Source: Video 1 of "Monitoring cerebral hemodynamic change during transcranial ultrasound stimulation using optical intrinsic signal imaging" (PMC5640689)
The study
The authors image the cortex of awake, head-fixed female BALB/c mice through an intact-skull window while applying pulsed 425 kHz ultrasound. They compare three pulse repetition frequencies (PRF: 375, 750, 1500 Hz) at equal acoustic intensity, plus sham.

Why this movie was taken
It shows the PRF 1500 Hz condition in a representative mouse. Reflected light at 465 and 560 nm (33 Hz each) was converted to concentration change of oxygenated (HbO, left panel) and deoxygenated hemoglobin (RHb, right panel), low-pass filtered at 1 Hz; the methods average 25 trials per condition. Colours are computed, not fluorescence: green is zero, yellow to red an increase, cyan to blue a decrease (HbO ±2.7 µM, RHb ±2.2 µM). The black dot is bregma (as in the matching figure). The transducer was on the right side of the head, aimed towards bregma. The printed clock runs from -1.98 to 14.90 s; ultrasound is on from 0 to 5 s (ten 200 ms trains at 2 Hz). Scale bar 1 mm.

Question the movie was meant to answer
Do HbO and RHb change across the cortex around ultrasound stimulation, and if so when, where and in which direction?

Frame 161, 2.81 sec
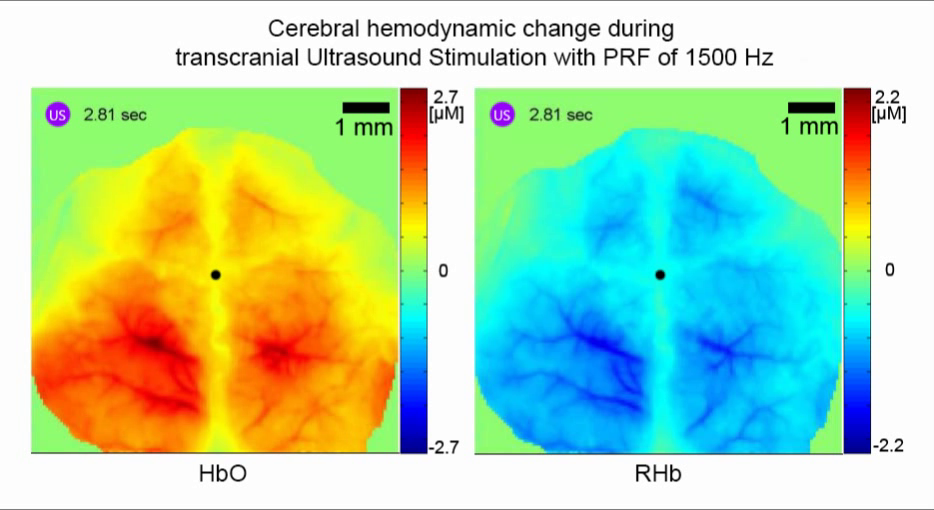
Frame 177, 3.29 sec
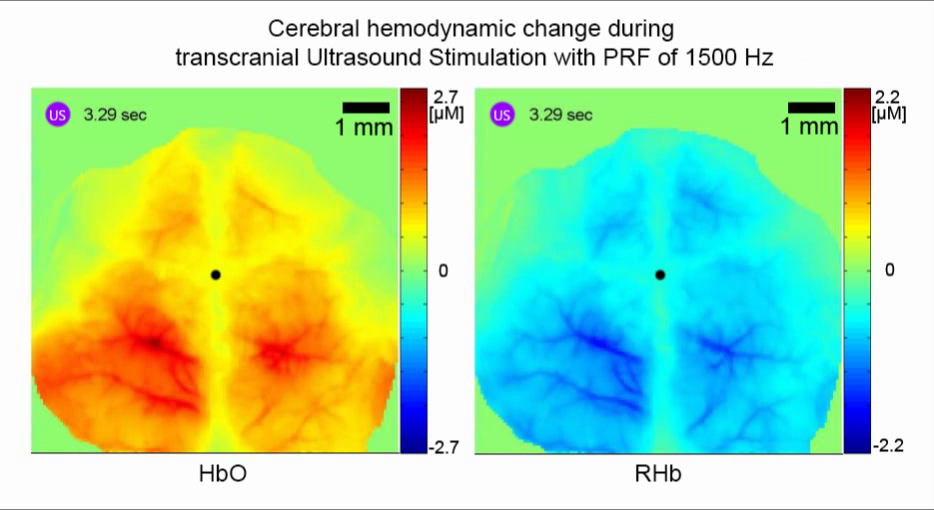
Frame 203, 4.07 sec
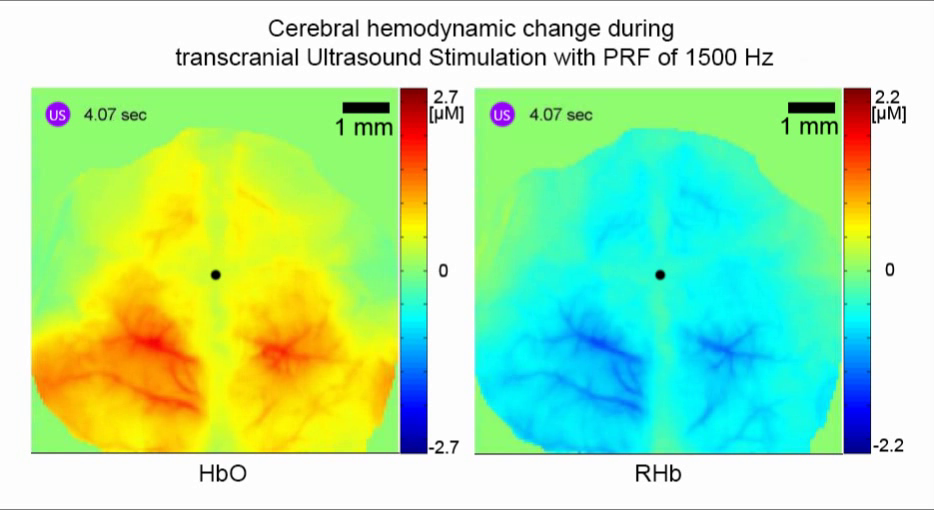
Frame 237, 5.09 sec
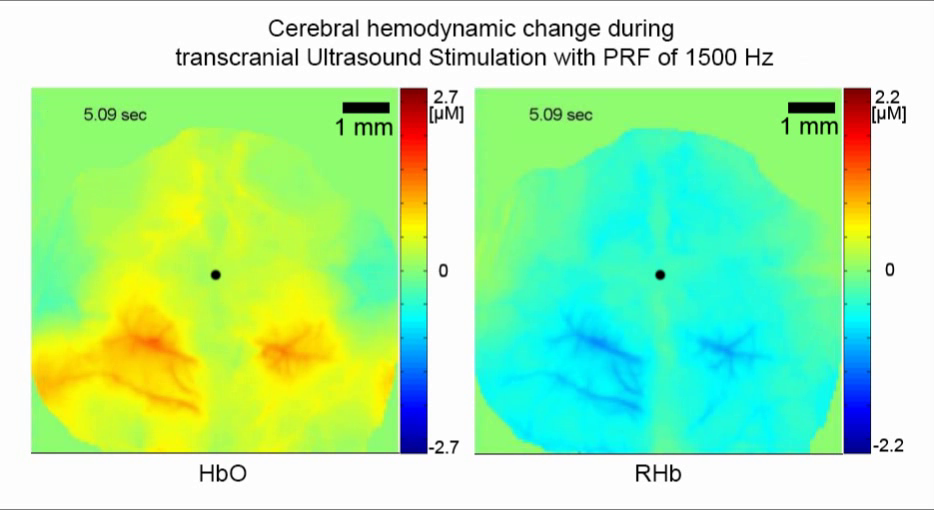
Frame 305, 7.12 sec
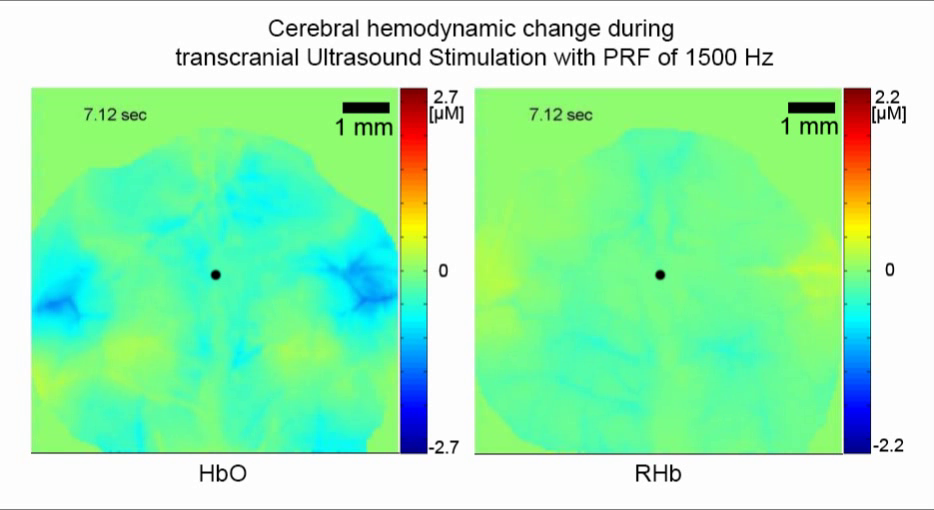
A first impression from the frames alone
Lateral cortex reverses to a blood-volume deficit while trains continue, across a sharp border with cortex still in surplus. Seen: lateral HbO peaks early (about 1.7 s), crosses zero at about 4.0-4.3 s with ultrasound still on, and becomes a branching deficit by 6.2-6.7 s. The cortex just behind it stays above baseline, and on the far side the border is a narrow, almost straight line. RHb is not clearly raised when the HbO deficit starts, so volume falls first. Known: negative haemodynamic surrounds with arterial constriction occur in sensory cortex. Inference: this may be an active negative response in lateral somatosensory territory, beginning during stimulation, rather than only a post-stimulus undershoot. A sharp opposite-sign border is hard to explain by a uniform fall in pressure. A vascular-territory boundary or edge optics could also create it.

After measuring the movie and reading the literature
Side cortex loses blood while ultrasound continues
In the one mouse shown, both sides of the cortex first gain oxygenated blood during a five-second ultrasound stimulus and then drop below their starting level before it ends, while cortex just behind stays raised; the source paper already plots this pattern and reads it as local suppression.

What cannot be tested here comes first: neurons, vessel diameter, area borders, hearing and movement were not recorded, so the cause stays open. The data are one averaged movie of one mouse.

Within it, lateral cortex does fall below baseline before the ultrasound stops, in 2 of 2 hemispheres and in 56 of 60 overlapping small regions. HbO about 3.3 mm from the midline peaks near 0.9 µM at 1.6 s, crosses zero at 4.25 s (left) and 3.98 s (right), and later passes -1.1 µM. A baseline shift of 0.15 µM does not move this past 5 s. RHb is negative at the crossing in 60 of 60 regions, and computed total haemoglobin falls first in 59 of 60, while posterolateral cortex stays positive past 6 s in 50 of 50. Yet at 5 s only 5% of the mask is below -0.1 µM; most of the deficit follows the trains.

The 'sharp border' fails. It is 1.1-1.4 mm wide, its zero line sweeps back about 1 mm between 4.8 and 6.7 s, and the gradient exists at 2 s, when everything is positive.

Would a uniform pressure fall do? Not alone: pixels with matched peaks cross at 4.3 s laterally and 6.2 s elsewhere, and a scaled global waveform misses lateral cortex by about 0.6 µM at 5 s. Part of crossing time does follow peak size (r = 0.57). My decomposition gives a global part (96.6%) and a second part (2.2%), negative laterally and positive in parietal and posterior cortex.

That second part resembles the authors' own PC2 in Fig. 4c. They find both components in six of seven mice, mapping the sign for one, and suggest suppression of one region beside activation of another. Speckle flow in another mouse dips laterally at 3-4 s, against edge optics, but is recovering at 5 s, when HbO is still falling. Fig. 2 shows the lateral decrease at 1500 and 750 Hz, faint at 375 Hz and absent in sham. The phenomenon is therefore in the source paper; only the lateral timing is added.

A local negative response is plausible. Bilaterality, audible PRF and absence under isoflurane suggest an indirect origin through hearing or arousal (inference): deafening mostly removes widespread cortical responses to ultrasound up to 500 kPa, and arousal hyperpolarises barrel cortex. An early undershoot of a brief onset response, or arterial steal, remains open.

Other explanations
1. Uniform fall subtracted from a graded rise. For: r=0.57 between peak and crossing time; peak plus offset explains 97% of spatial variance at 3 s and 73% at 5 s. Against: lateral residuals -0.24, -0.41 and -0.56 at 3, 5 and 6 s (SD elsewhere 0.06-0.17); peak-matched pixels differ by 1.9 s. About 5% as sole cause.
2. Early undershoot of a brief onset response (startle or adaptation to later trains) with a faster lateral waveform. For: lateral peak about 0.5 s early; whole cortex later undershoots. Against: it starts while trains continue, but that does not exclude it. About 30%; not separable here.
3. Vascular territory or steal. For: lateral position, vessel-textured deficit. Against: nothing decisive; no angiogram. About 15%, overlapping with the main reading.
4. Window edge, skull curvature or haemoglobin crosstalk. For: regions touch the window edge; RHb maps differ between PRFs. Against: gain or path error alone does not reverse HbO sign; posterolateral cortex at the same edge stays positive (50 of 50 ROIs); speckle shows a lateral decrease too. About 5%.
5. Acousto-optic effect or heating. Against: bilateral, seconds long, absent under deep isoflurane. About 2%.

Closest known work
Nearest: PMC5640689 (source, opened): the same bilateral lateral decrease, mapped as HbO, as PC2 and as flow. Left over: a lateral time course for one mouse (HbO crossing 4.0-4.3 s, computed THb earlier) and the finding that the border is graded and moving. These are details, not a new phenomenon.

PMC5883328 (opened by keyword): with arousal, barrel cortex and area LM only hyperpolarise; auditory cortex and V1 depolarise first. A similar sign pattern by area; voltage, no ultrasound, areas mapped (not here).

PMC4922613 (opened by keyword): awake mouse haemodynamics as global plus local parts, the global part tied to pupil. Visual cortex; no lateral deficit.

PMC10690554 (opened by keyword): 270 kHz ultrasound gives widespread bilateral calcium responses in hearing mice, mostly eliminated by deafening at or below 500 kPa. Here 0.53 MPa, just above that range; at 900 kPa off-target responses persisted in deafened mice. Activation, not deficit.

PMC11931294 (opened by keyword): locomotion gives an early HbT fall in draining and meningeal veins; the whisker region rises, opposite to here.

PMC12577710 (opened by keyword): ultrasound gives negative BOLD with raised HbT; opposite in volume.

PMC11349898, PMC6423784, PMC5925215 (abstracts only): ultrasound excites cortex, or raises HbO or flow.

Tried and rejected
- Single global waveform scaled per pixel: leaves -0.55/-0.63 µM laterally at 5 s.
- Peak gain plus uniform offset: lateral residuals remain.
- Baseline error: ±0.15 µM does not move the main-ROI HbO crossing past 5 s.
- ROI choice: 56 of 60 cross before 5 s, 4 of 60 do not.
- Splice or jump: none relevant.
- Sharp fixed border: rejected.
- Vessel identity by high-pass correlation: inconsistent, no artery/vein claim made.
- Pixel measurement of the figures' sham and other-PRF maps: not possible in the sandbox, which holds only the movie; those comparisons are by eye.
- Five searches returned no separate paper with this lateral deficit under ultrasound; not exhaustive.

